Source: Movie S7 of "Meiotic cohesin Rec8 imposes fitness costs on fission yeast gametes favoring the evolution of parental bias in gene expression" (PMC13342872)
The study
The authors mate the two gamete types of Schizosaccharomyces pombe, P (h+) and M (h-), and test what each parent's copy of meiotic cohesin genes, such as rec8 and rec11, does in gametes and zygotes.

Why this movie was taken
To follow one chromosome-arm locus, lys3, about 3 Mb from the centromere of chromosome I, in different crosses. Green: ParB-eGFP bound to parS at lys3 on the P-parent chromosome. Magenta: ParB-mCherry-NLS bound to parS at lys3 on the M-parent chromosome. Rows, top to bottom: brightfield, green, magenta. Columns, left to right: both parents wild type; both rec8Δ; only h- (M) rec8Δ; only h+ (P) rec8Δ; both rec11Δ. Yellow dashed outlines in the first frame mark cells to follow. The clock (hr:min, from the start of the timelapse) runs from 00:00 to 13:10. Scale bars 2 µm.

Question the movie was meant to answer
How do the labelled lys3 loci look, in number and spacing of dots, over time, and does this differ between the crosses?

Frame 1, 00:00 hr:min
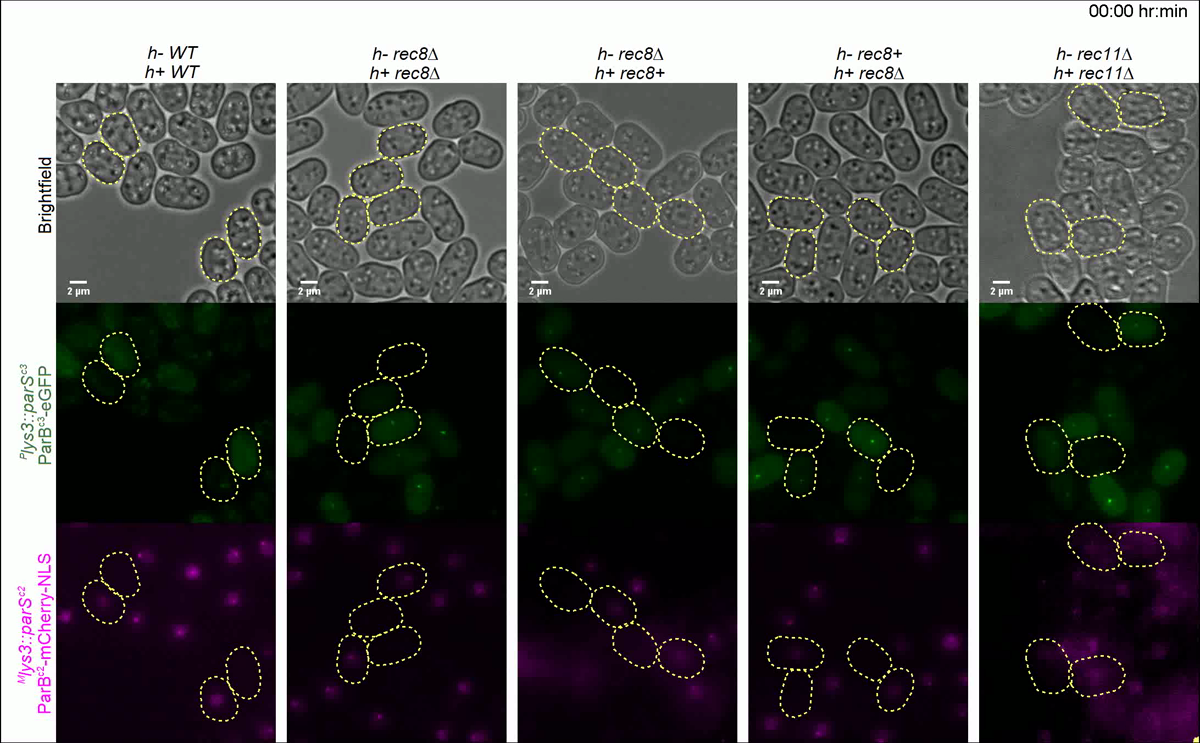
These are starved fission yeast gametes still in their separate-parent state. Each outlined P cell lies against an M partner, and the reporters have not mixed: ParB-eGFP fills one cell of a pair and the nuclear ParB-mCherry-NLS marks the other, so no outlined pair shows evidence of fusion yet.

Normally, nitrogen starvation arrests cells in G1, and pheromone signalling drives P and M to fuse. Their nuclei then join, and the zygote replicates its DNA and sweeps its nucleus back and forth (horsetail movement) while homologs pair and recombine, before two divisions and sporulation. Rec8 is the meiotic kleisin subunit of the cohesin ring; with Rec11 it acts mainly along chromosome arms, supporting axis formation and recombination, whereas Rec8 with Psc3 serves centromeres. Because lys3 lies far out on an arm, its dots can report whether sisters stay together and how close homologs come. The one-sided rec8Δ crosses ask whether one parent's copy suffices.

At present, P cells with a resolvable lys3 focus generally show one dot over diffuse ParB-eGFP, while M nuclei show mostly a nuclear haze that obscures any focus. One dot fits an unreplicated G1 locus, but closely held sisters would look identical. No difference between crosses is evident yet.

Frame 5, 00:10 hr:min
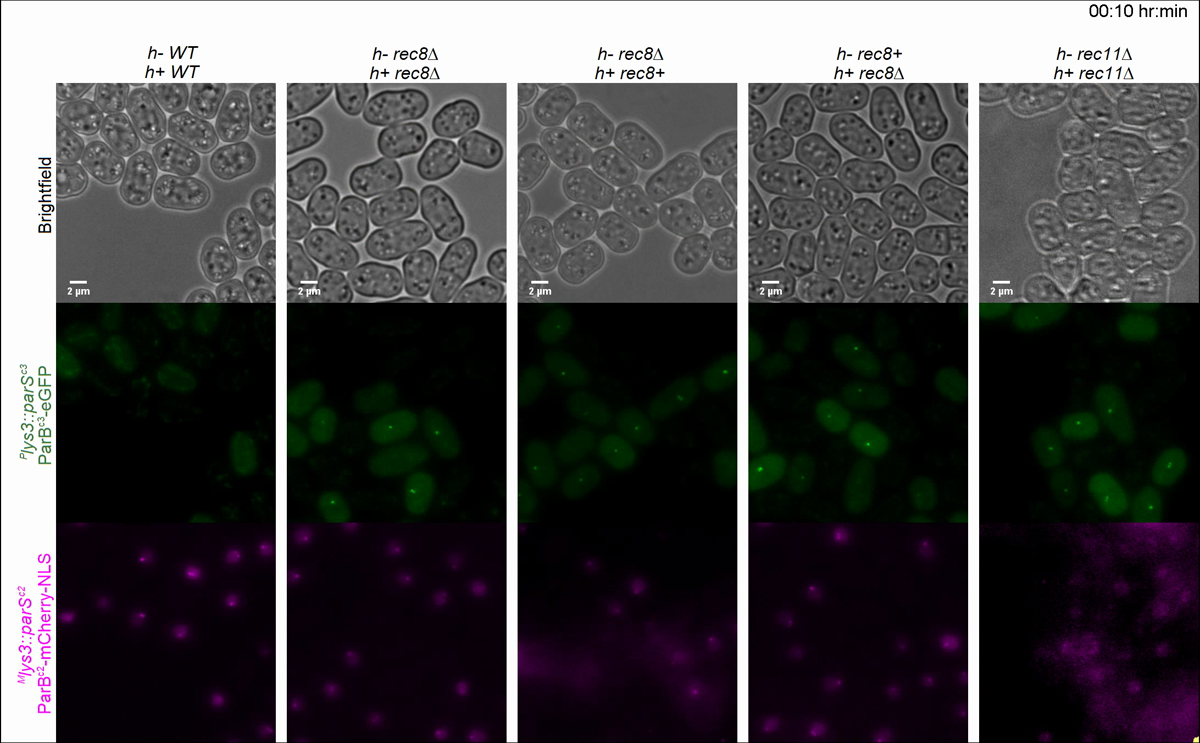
The gametes have not visibly moved on in these ten minutes: partners remain separate cells, with ParB-eGFP still confined to P cells and ParB-mCherry-NLS to M nuclei. A fusion pore would probably let the diffuse eGFP leak into the partner quickly, so the lack of mixing argues that cell fusion has not yet occurred in the followed pairs.

The loci are easier to read now. Several M nuclei, clearest in the wild-type cross, show a compact dot within the nuclear haze. More P cells in the mutant crosses also show a sharp dot, mostly one per cell; wild-type P foci remain hard to see. The opening frame was coarsely compressed, so this gain is probably not new ParB loading. Single dots even without Rec8 or Rec11 are expected if lys3 is unreplicated in G1, when there is no sister to hold, so they do not yet test cohesion.

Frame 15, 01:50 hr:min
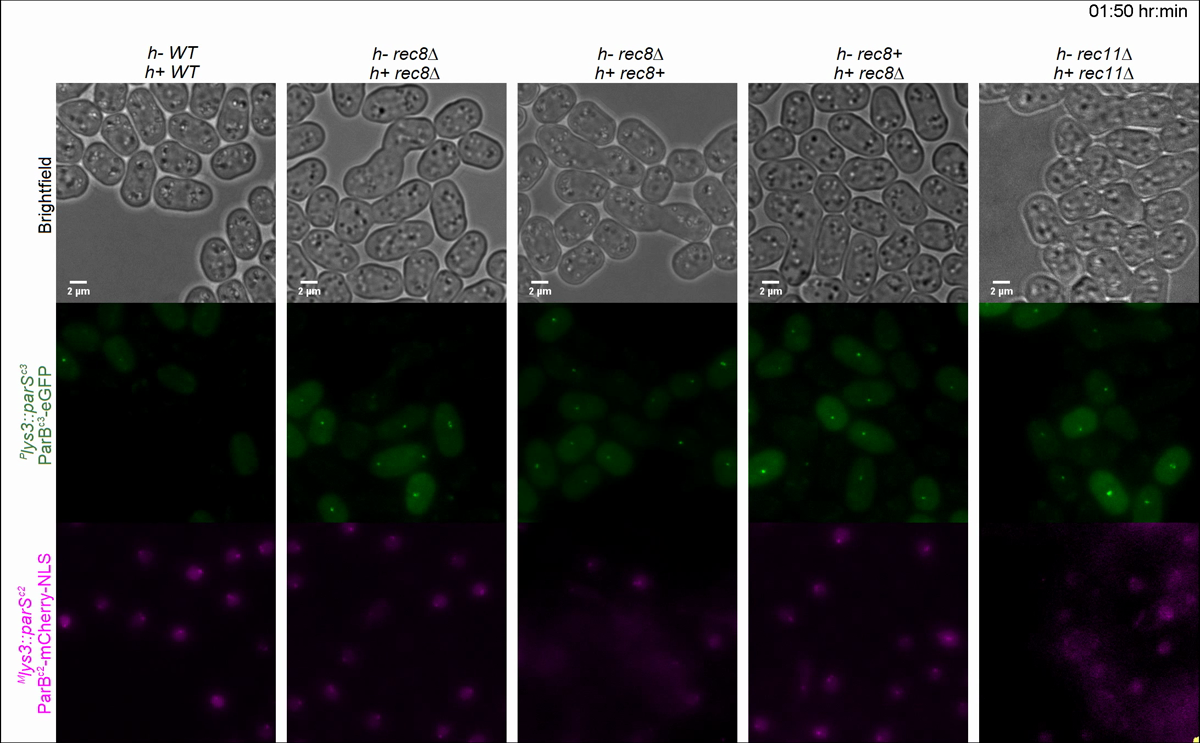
Mating is well under way in all four mutant crosses, while both wild-type pairs are still unfused. A fusion pore mixes the two cytoplasms: diffuse ParB-eGFP falls in the P cell as it rises in its partner, by about 00:30 in one M-only and one P-only rec8Δ pair, by 00:50 in a rec11Δ pair and the second M-only pair, and by 01:30 in the later of the two double rec8Δ pairs. Continuous, necked outlines follow as the wall between partners is removed. In the earlier double rec8Δ zygote the ParB-mCherry-NLS nucleus leaves the M cell at 01:10 and lies in the P half by 01:20, probably on its way to join the P nucleus. Losing Rec8 or Rec11 therefore blocks neither fusion nor nuclear migration. The wild-type lag probably reflects asynchrony between samples.

In the earliest M-only and P-only zygotes the ParB-eGFP dot, still bound to parS, already changes place within a stretched nucleus, as early horsetail movement would do.

One unmated, still-bright P cell in the double rec8Δ cross carries two eGFP dots that move from close together at 01:40 to about 5 µm apart at 01:50. That speed and spacing suggest a last mitosis rather than failed meiotic cohesion. Homolog pairing is not yet readable.

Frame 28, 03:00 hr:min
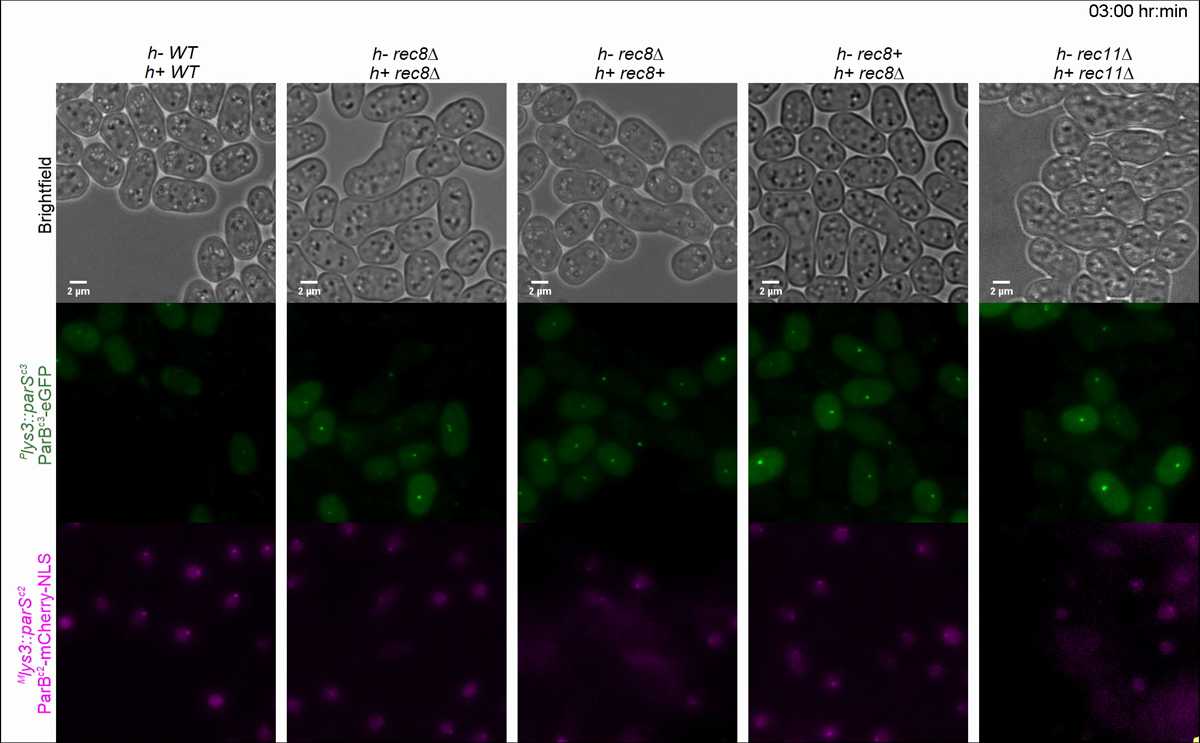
The mutant zygotes are now in meiotic prophase, and the last followed mutant pairs fuse. In the earlier M-only rec8Δ zygote, the P lys3 dot crosses about 6 µm of the cell between 02:00 and 02:10, then returns by 02:50; in the later one it swings about 5 µm out and back between 01:50 and 02:40. This fits horsetail movement, in which dynein pulls the nucleus by its spindle pole body, although ten-minute sampling is too sparse to follow single strokes. Each locus mostly appears as one dot, so any sisters are unresolved; replication timing is unknown.

At 02:20 the P locus of a rec11Δ zygote resolves into two points about 0.9 µm apart, and at 02:30 that of the earlier double rec8Δ zygote into two fainter, closer ones. Their nuclei are undivided, so if replicated these are probably sisters whose arms have parted; in other work, rec8 mutants also separate sister arm loci in some prophase cells (PMC4830870). An M focus can be picked out in some frames, often within about 1 µm of the P dot, which is little closer than chance in so small a nucleus.

The later P-only rec8Δ and rec11Δ pairs mix cytoplasm by about 02:00. The two-dot P cell has formed a septum and become two one-dot cells, supporting a last mitosis. Wild-type pairs remain unfused.

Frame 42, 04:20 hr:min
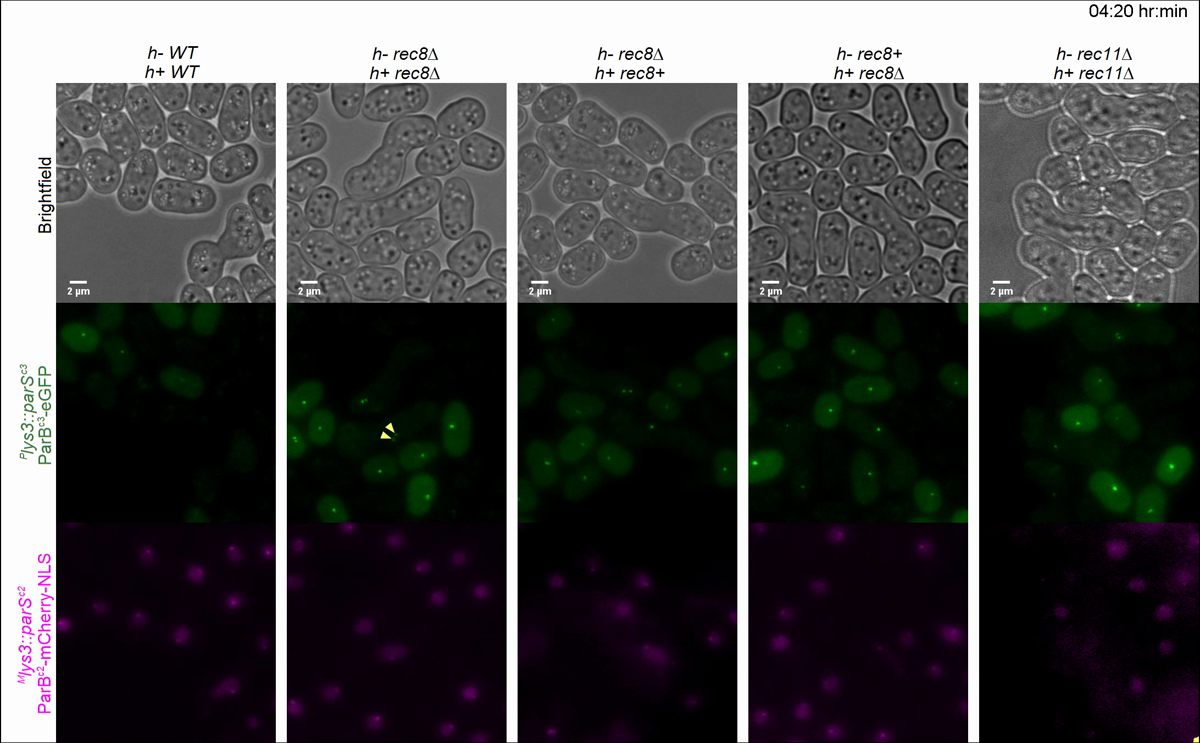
The fastest mutant zygotes now leave prophase and enter meiosis I, so a pair of dots has two possible meanings. In the earlier M-only rec8Δ zygote the P lys3 dot is single, at most slightly stretched, up to 03:50. At 04:00 its nucleus has become two, 3 µm and then 9 µm apart, and only now do two clear dots appear, 0.3 then 0.8 µm apart, both in the same nucleus. Its sisters have therefore probably gone to one pole together. The earlier double rec8Δ zygote does the same at 04:10–04:20. The earlier P-only rec8Δ zygote instead sends one dot to each new nucleus, about 7 µm apart, at 04:20.

Splitting inside an undivided prophase nucleus is a better test of arm cohesion. It is clear in the later double rec8Δ zygote, whose dot resolves into two about 0.4–0.7 µm apart between 03:40 and 04:20, and in the earlier rec11Δ zygote at 03:40 and 04:20. In one-sided rec8Δ zygotes the dots marked by arrowheads are only elongated, by roughly 0.3 µm, which hints at a partial loosening of sister arms at most.

The wild-type pairs finally fuse, eGFP entering one M partner at about 03:50 and the other at 04:10. In the first, the mCherry nucleus stretches into the neck by 04:20. A wild-type prophase control is still to come.

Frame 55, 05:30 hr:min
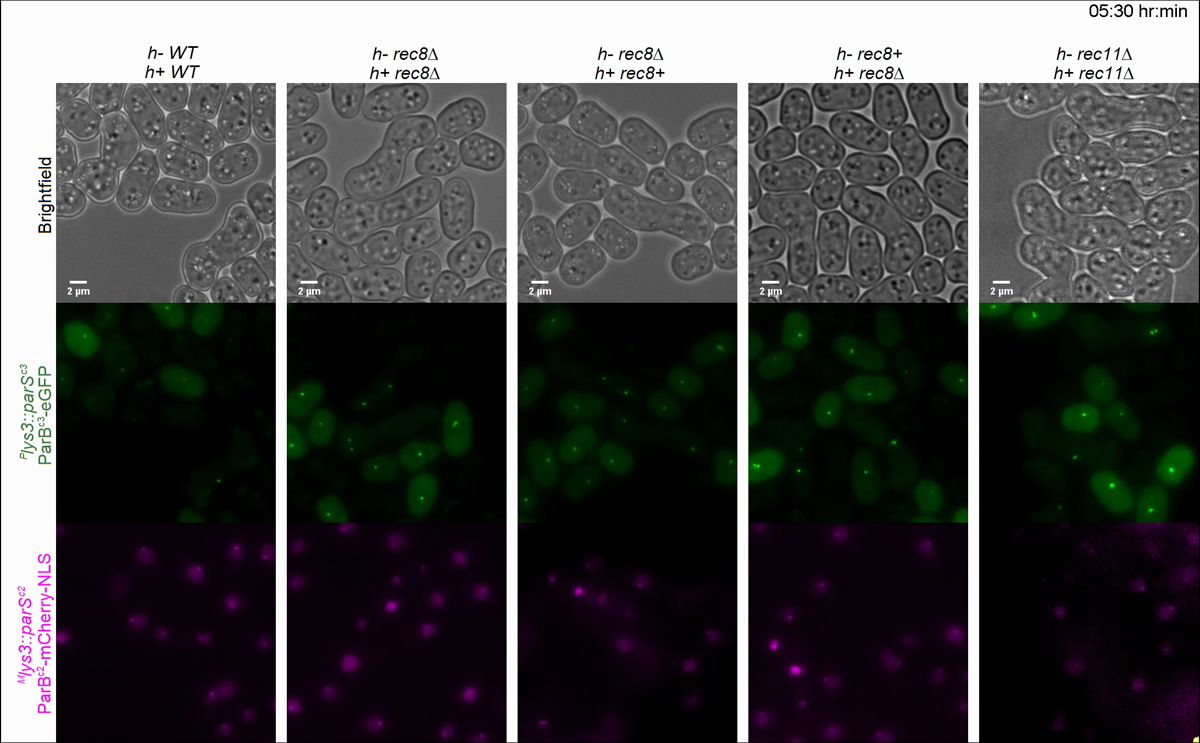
Most mutant zygotes are now passing through their nuclear divisions while both wild-type zygotes are in prophase. In the earlier double rec8Δ zygote two nuclei are present from 04:20 and both P lys3 dots stay in one of them. At 04:50 ParB-mCherry-NLS floods the cell, and by 05:00 it is back in several compact nuclei with the dots almost 5 µm apart, each beside a different one. The flood fits the loss of the nuclear barrier known from anaphase II (PMC4735346), so these sisters travelled together at meiosis I and parted at meiosis II. The earlier M-only rec8Δ zygote follows the same course at 04:50. The earlier P-only zygote floods at 05:00, its dots having parted one division earlier.

Meiosis I also takes place in three more zygotes. In the later M-only rec8Δ zygote one dot becomes two on separate nuclei at 05:00, 8 µm apart by 05:10. In the earlier rec11Δ zygote (04:40) and the later double rec8Δ zygote (05:10–05:20) both dots stay with one nucleus. Mixed outcomes are unexpected for rec8Δ, in which sister centromeres are known to part at meiosis I (PMC10917647), but lys3 is far from its centromere.

Both wild-type nuclei lengthen and shift along their zygotes, fitting karyogamy and horsetail movement. Their P locus stays a single dot, and in the zygote that fused first an M focus lies about 1–1.7 µm away.

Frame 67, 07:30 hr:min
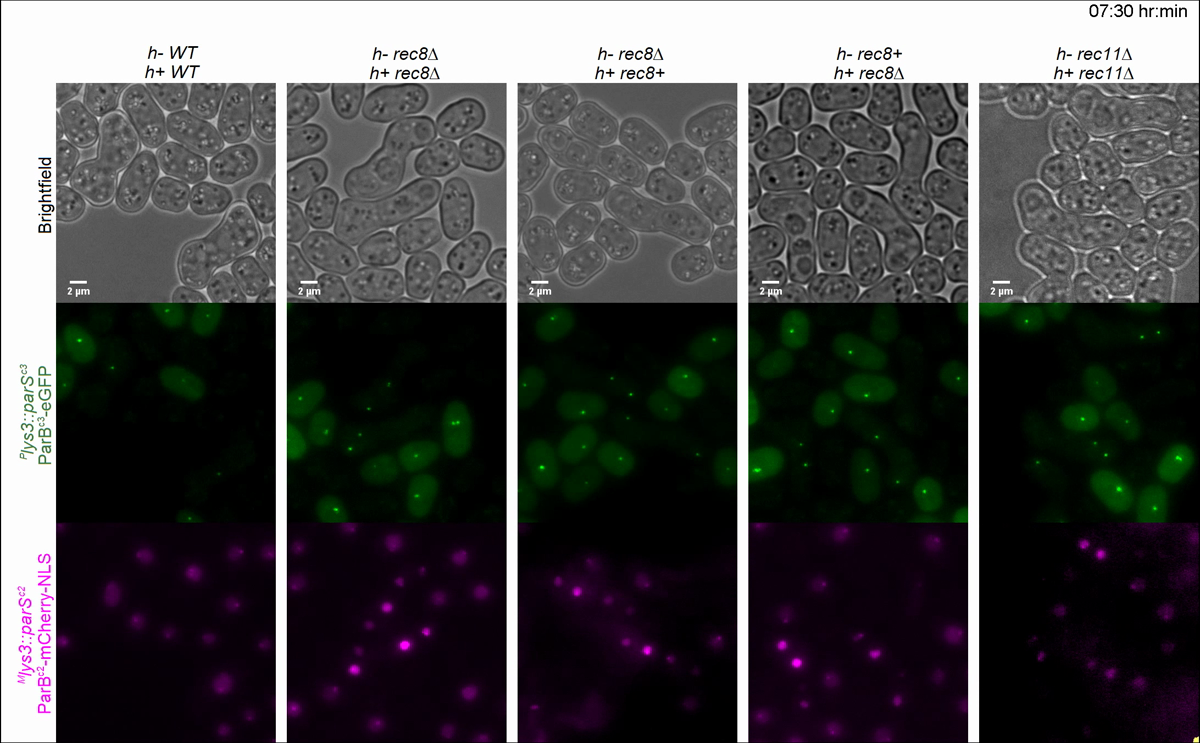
The mutant zygotes complete meiosis II, whereas wild-type zygotes are still in prophase. In the later double rec8Δ zygote the meiosis I nucleus carrying both P lys3 dots loses its ParB-mCherry-NLS to the cell at 06:00. By 06:10 compact nuclei have formed and the dots, about 2 µm apart, sit on two neighbouring nuclei, one bright and one dim. Its sisters thus parted at the second division, as in the earlier double zygote. Both rec11Δ zygotes behave alike: their paired dots share one nucleus after meiosis I and separate to 2–3 µm when the nuclei re-form at 05:40 and 07:00.

The later M-only rec8Δ zygote floods at 05:50 and has several nuclei again by 06:00, its dots staying near opposite ends where meiosis I left them. The later P-only zygote keeps one dot until 05:50, sends one to each nucleus at 06:00, then floods at 06:40 and regains compact nuclei by 06:50. Faint spore outlines appear in the earliest M-only and double zygotes by about 07:20.

Each wild-type zygote keeps one elongated, moving nucleus that rounds up by about 07:30, when horsetail movement is probably ending. The P locus is a single dot in both throughout, as intact arm cohesion predicts. In the zygote that fused first, an M focus now lies within about 0.6 µm of the P dot in most frames, closer than before, which suggests homolog pairing. An unmated rec8Δ P cell also shows two close dots, so doubling alone need not mean meiosis.

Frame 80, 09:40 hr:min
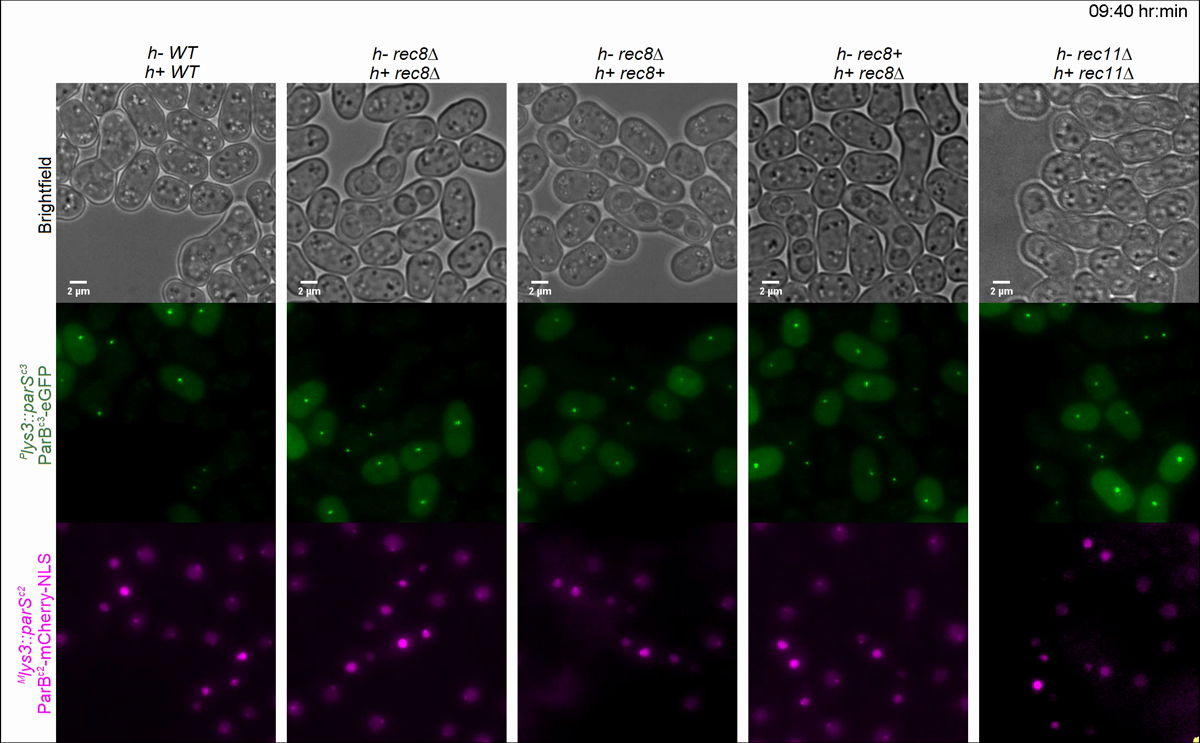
The wild-type zygotes now complete both meiotic divisions, giving the missing control. The zygote that fused first divides its nucleus at 07:50. Its single P lys3 dot resolves at that moment into two, 0.6 µm apart and then about 1 µm, both in one of the two nuclei, so its sisters probably stayed together through meiosis I. ParB-mCherry-NLS disperses at 08:40 as these dots part to about 3 µm, and compact nuclei have re-formed by 08:50, with the dots beside neighbouring ones. The wild type thus shows the same pair of dots after meiosis I as several mutants did; what sets it apart is one dot before division.

In the other wild-type zygote the dot stays single in an undivided nucleus until 08:20. At 08:30 there are two nuclei, each with a dot, 6 µm apart and 8 µm by 08:40. Its sister loci have therefore parted at meiosis I, as a crossover between centromere and lys3 allows even when sister centromeres co-segregate. Dispersal follows at 09:20 and compact nuclei return by 09:30. Because dispersal comes after a visible first division in both zygotes, it marks anaphase II, in wild type as in mutants.

Mutant zygotes meanwhile form round, walled spores. Both M-only and both P-only rec8Δ zygotes show about four, while the earlier double rec8Δ zygote has only two clear ones and leaves other nuclei unpackaged. Spore chromosome content remains unknown.

